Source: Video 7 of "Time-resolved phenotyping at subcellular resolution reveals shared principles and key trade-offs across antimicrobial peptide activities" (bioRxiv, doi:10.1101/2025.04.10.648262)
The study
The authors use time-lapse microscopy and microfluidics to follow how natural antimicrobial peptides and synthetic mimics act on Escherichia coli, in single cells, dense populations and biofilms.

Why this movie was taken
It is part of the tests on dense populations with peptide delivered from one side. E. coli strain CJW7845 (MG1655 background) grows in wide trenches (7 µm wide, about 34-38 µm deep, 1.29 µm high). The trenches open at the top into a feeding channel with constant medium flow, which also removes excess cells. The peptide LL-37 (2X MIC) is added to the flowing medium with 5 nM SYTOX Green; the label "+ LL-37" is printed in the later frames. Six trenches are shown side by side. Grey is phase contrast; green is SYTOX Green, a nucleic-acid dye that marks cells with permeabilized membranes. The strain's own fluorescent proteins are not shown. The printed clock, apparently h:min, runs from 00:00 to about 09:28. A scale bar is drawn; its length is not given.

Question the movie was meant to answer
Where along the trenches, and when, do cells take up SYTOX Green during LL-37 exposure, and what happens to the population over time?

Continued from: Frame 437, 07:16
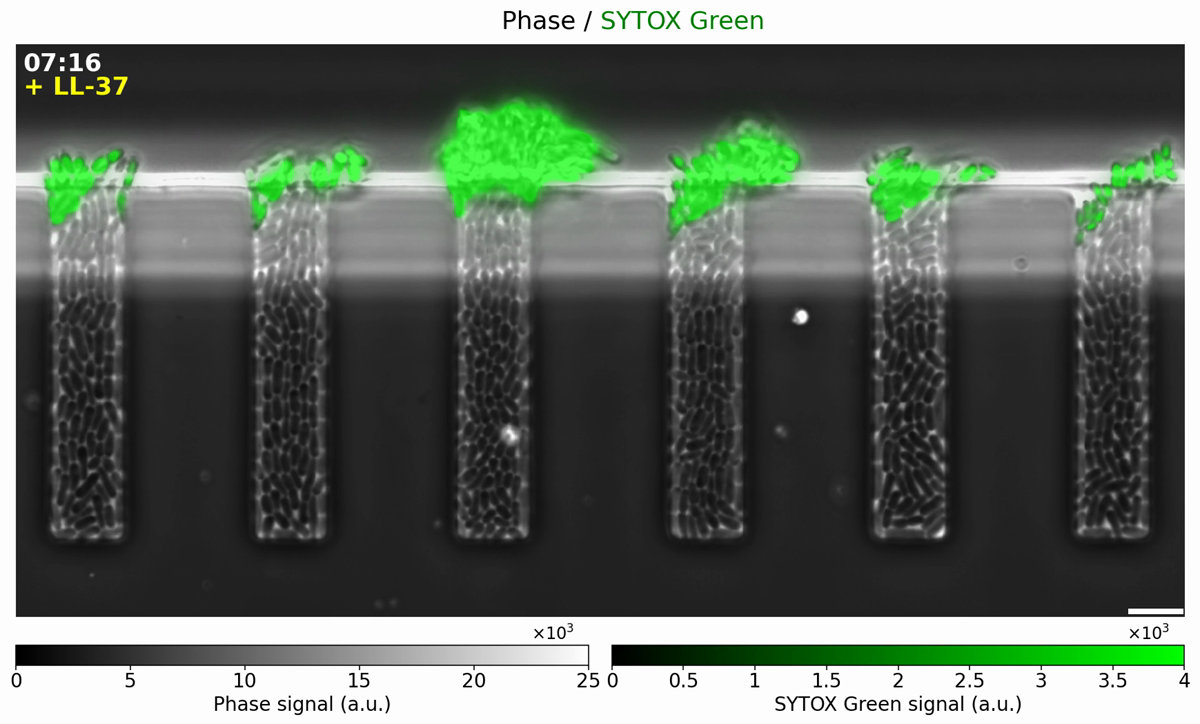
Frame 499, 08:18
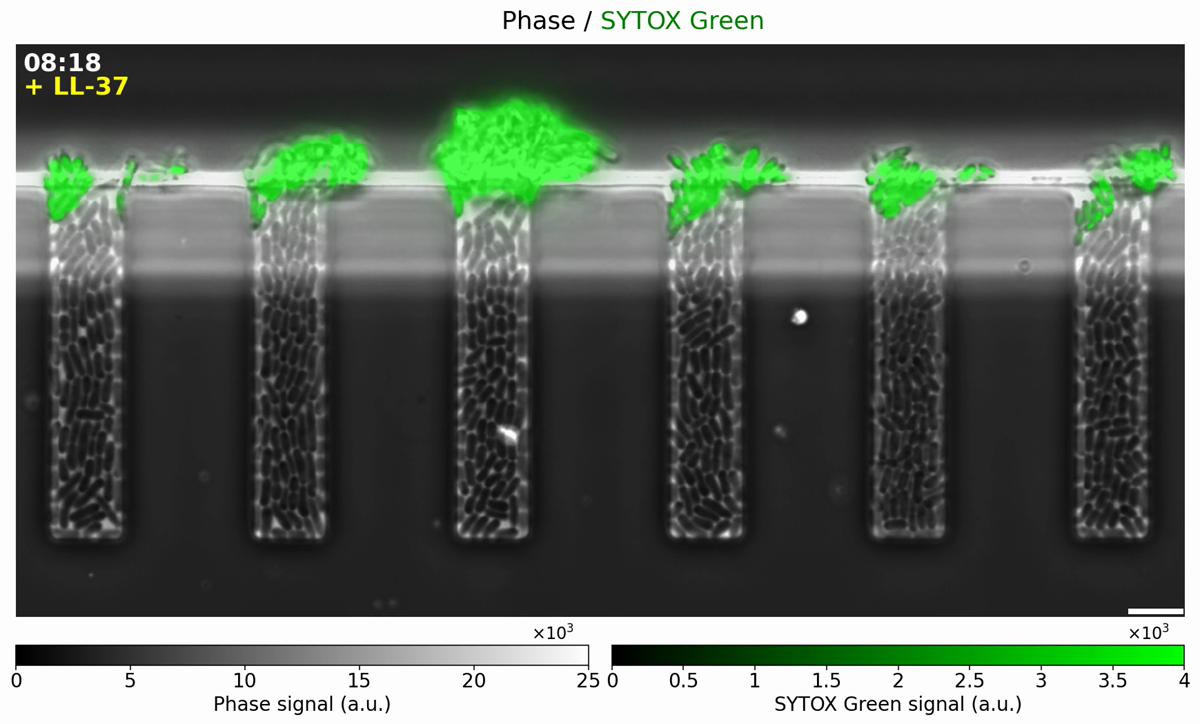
About eight hours into LL-37, death and removal at the mouths remain in rough balance while the inner *E. coli* populations persist. The fourth trench loses most of its large channel clump by 07:26, but its wall-lodged wedge of permeabilized cells stays. Behind that wedge its rods become so crowded by 08:05 that their outlines blur, probably because they tilt or stack, and at 08:10 they abruptly spread apart again without losing the wedge. Its interior remains SYTOX-negative throughout, so the outer mass was not needed as a shield, though the remaining wedge could still bind peptide.

The second trench shows the opposite phase: its scattered dead cells fluctuate, then merge between 07:57 and 08:18 into a dense cap. Expelled rods probably stick there and become permeabilized. The fifth's wedge spreads partway across its mouth and retreats by 08:08. The first loses stained cells from its free side by 08:18, and its rods look less crowded, consistent with another release.

The third cap keeps its shape, but at 08:17 the rods beneath it loosen within a minute and leave a gap under it; the trapped debris deeper in the trench changes shape in the same minute, as the rods squeezing it move. Live cells therefore probably escape past even the thickest cap. The sixth's wall cells persist without spreading inward.

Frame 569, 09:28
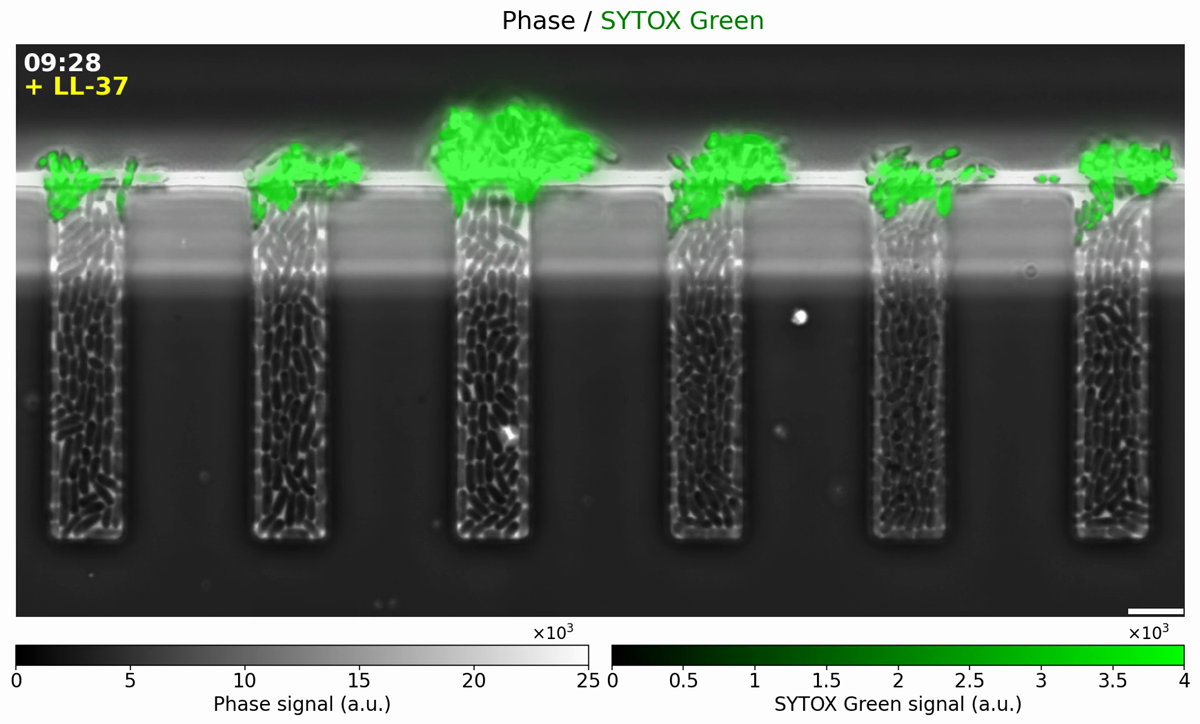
More than nine hours into LL-37, nearly all inner *E. coli* remain SYTOX-negative and keep regrowing, while dead cells turn over at the mouths. The one clear exception is in the fourth trench: from about 08:25 a single rod against the wall, some 17 µm inside the mouth, takes up dye, stays dim and moves only slowly outward until 09:06. Its neighbours stay unstained, so this is an isolated permeabilized cell, perhaps damaged by crowding or by peptide that leaked in, rather than an advancing front. Around it the rods crowd until their outlines blur; at 09:07 they spread apart in one burst and the stained rod leaves its place, probably swept out.

At 08:38 the second trench loses most of its new cap. Its rods slant toward the opened side, as if streaming past the remaining wall-lodged cells, and by 09:28 permeabilized cells again bridge the mouth. The fourth's channel clump, lost at 07:26, has also regrown, stained cells in the fifth reach both sides of its mouth, and the sixth now gathers a clump across its own.

The gap beneath the third cap closes by 08:41, and its rods loosen again at about 09:24.

Killing therefore persists at the exposed edge without clearing the population. Growth and expulsion clearly oppose it. Peptide capture probably helps: in a companion movie imaging LL-37, peptide spreads to the bottom of an empty trench but stays near the mouths of occupied ones. How much each contributes here would need growth to be stopped.

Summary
*E. coli* growing in dead-end trenches push outward as they divide, so each population renews itself from within and loses cells at the mouth. LL-37 enters through that same opening and permeabilizes the most exposed cells. The label appears at 00:23, yet the populations keep growing, and SYTOX first marks an outer rod at 01:15, reaching all six trenches by 01:37. Dead cells stick together as caps, which growth drives to or past most mouths by 02:54. The populations then hold a rough steady state. Unstained rods pack behind the caps, abruptly loosen within about a minute, probably by escaping into the channel, and refill over the next 10 to 25 minutes (the sixth trench at 01:59, the fifth at 03:11, the second at 03:25, the first at 05:48). A strip of dead cells widens in the fourth trench by 06:04 but is pushed back by 06:40. At 09:28 the interiors remain packed and SYTOX-negative. Outward growth clearly opposes killing. Peptide capture is not imaged here, but a companion movie of the study shows LL-37 filling an empty trench while staying near the mouths of occupied ones.

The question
SYTOX uptake begins about 50 minutes after the LL-37 label and stays at the mouths, along the adjacent walls and in channel clumps. Deeper uptake is rare and does not spread: one or two rods about 10 µm inside the third trench are gone at 03:27, and a single wall-side rod about 17 µm inside the fourth is stained from about 08:25 until the burst of 09:07. The populations persist by regrowing behind the dead edge. The movie answers where and when clearly: 01:15 to 01:37 for onset, 02:54 for the caps, 03:48 and 07:16 for confinement, and 09:28 for persistence. It answers why only partly. It shows neither peptide nor dye penetration and has no untreated or growth-arrested control; SYTOX exclusion combined with regrowth indicates a living population without proving that every inner cell is viable.

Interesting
1. Inner rods become shorter and their growth slows. The longest tenth of measurable inner rods exceed about 4.2 µm at the start but only about 2.4 µm from 03:00 on, and the outward stretching of the inner population falls from about 1.0 to 0.55 per hour. A companion movie with cecropin A slows too, though less, so crowding and nutrient limitation behind a plugged mouth may be the shared cause, with sublethal LL-37 possibly adding to it. I am fairly sure of the changes, less so of their cause, because squeezed rods tilt and bursts are hard to track. An untreated trench of equal crowding would test this.

2. Packed populations loosen within about a minute, roughly every 10 to 20 minutes per trench, often while part of the cap remains. The trenches do so no more in step than chance predicts, which argues for pressure stored locally behind a leaky plug rather than pulses of flow. I am confident of the bursts, less so of the mechanism. Faster imaging, and DNase to weaken the caps, could test it.

3. The sixth trench lacks a full cap from about 03:12 to 08:30, yet its interior stays unstained. Expulsion may outpace lethal loading, or cells at its mouth and upstream may deplete the peptide. I am confident of the survival, unsure of the reason. Imaging LL-37 in this trench, growth arrest and isolated trenches would separate these explanations.

